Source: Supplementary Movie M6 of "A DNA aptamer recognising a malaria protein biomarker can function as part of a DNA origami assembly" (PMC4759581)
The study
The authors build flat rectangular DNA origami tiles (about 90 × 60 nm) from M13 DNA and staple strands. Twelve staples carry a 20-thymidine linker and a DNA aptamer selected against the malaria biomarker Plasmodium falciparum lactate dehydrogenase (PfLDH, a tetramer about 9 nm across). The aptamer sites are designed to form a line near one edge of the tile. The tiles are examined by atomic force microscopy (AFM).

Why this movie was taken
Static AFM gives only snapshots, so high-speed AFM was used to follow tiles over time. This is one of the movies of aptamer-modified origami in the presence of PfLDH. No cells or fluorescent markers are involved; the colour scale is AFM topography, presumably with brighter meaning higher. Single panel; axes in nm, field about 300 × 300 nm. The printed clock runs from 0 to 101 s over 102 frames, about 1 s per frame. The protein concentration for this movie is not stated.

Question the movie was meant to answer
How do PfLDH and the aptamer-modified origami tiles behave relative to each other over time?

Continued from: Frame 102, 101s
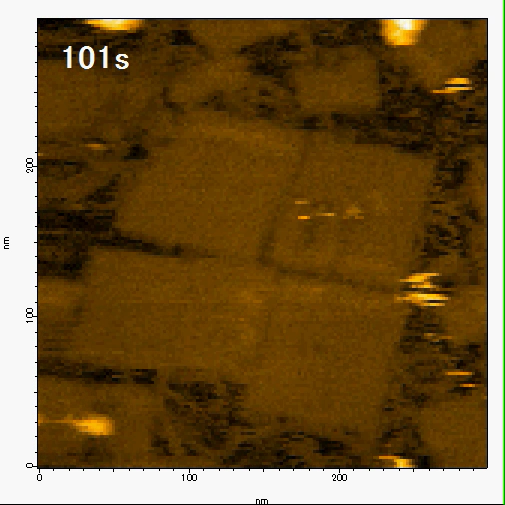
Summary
M13-based origami tiles present aptamers on flexible linkers, so a captured PfLDH tetramer should stay near the aptamer edge yet jitter. The tiles kept their arrangement throughout, while protein-sized particles, probably PfLDH, showed widely different residence times. One settled on a central tile by 2 s and stayed almost continuously through 99 s, repeatedly breaking into streaks and regathering, mostly within about 10 nm, as expected for a tether with changeable contacts. At 100 s it was cut off in mid-scan by a long one-line streak, and at 101 s its site was empty. A notch between two tiles on the left held protein briefly (21–27 s), then from about 34 to 78 s; after 80 s it saw only one-scan contacts. A particle on the lower tile persisted from start to finish, as did a tall mass at the upper-right margin. Other particles crossed the bare support, paused at edges and corners for seconds, and left, as outside the faint upper strip (87–92 s) and at a seam end (66–70 s). Tip force may have contributed: in other high-speed AFM work, scanning disrupted even single-site streptavidin–biotin binding [PMC7496922].

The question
Mostly answered for behaviour, partly for mechanism. Particles move over the support, some dwell on tiles, and long-held ones can leave: compare 32, 50 and 83 s with 100–101 s. Each central tile carries one raised strip close to a single edge, and it recurs at fixed places through the movie. The longest-held particle lies within about 5–6 nm of the line of its own tile's strip and takes up one end of it. In the paper's Movie M5 a particle likewise lands on the free end of such a line at 35 s and stays to 79 s. This favours aptamer capture at that site. The left-hand site lies about 20 nm from the nearest strip, so its cause remains open. Particle identity is inferred, and no aptamer-free tile control could be recognised in the other movies.

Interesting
First, the central particle's spells of rocking (14–16, 28–29, 50–51, 56–60, 68, 72, 78, 81–82 and 95 s) could reflect a tetramer gaining and losing aptamer contacts. Confidence is moderate for tethering and low for multivalency; tiles with one versus several aptamers, at varied tip force, would test this.

Second, three of the four strips hold no lasting tall protein, so most aptamers may be inactive, inaccessible or short of protein. Confidence is good that the strips are real raised features and moderate that they are aptamer lines; test with aptamer-free tiles, an asymmetric orientation marker and protein titration.

Third, corners and junctions repeatedly slow or hold protein (21–27, 34–78 and 66–70 s). They may expose aptamers, or adhesive edges may trap protein and compete with capture. Confidence is good for the recurrence and low for the cause; compare scrambled aptamers, blocked tile ends and isolated tiles.

One caution on sizes: tiles lying at right angles measure about 119 × 72 and 91–95 × 80–90 nm. The image is therefore probably stretched along the scan lines by roughly a third, and widths in that direction are overestimates.

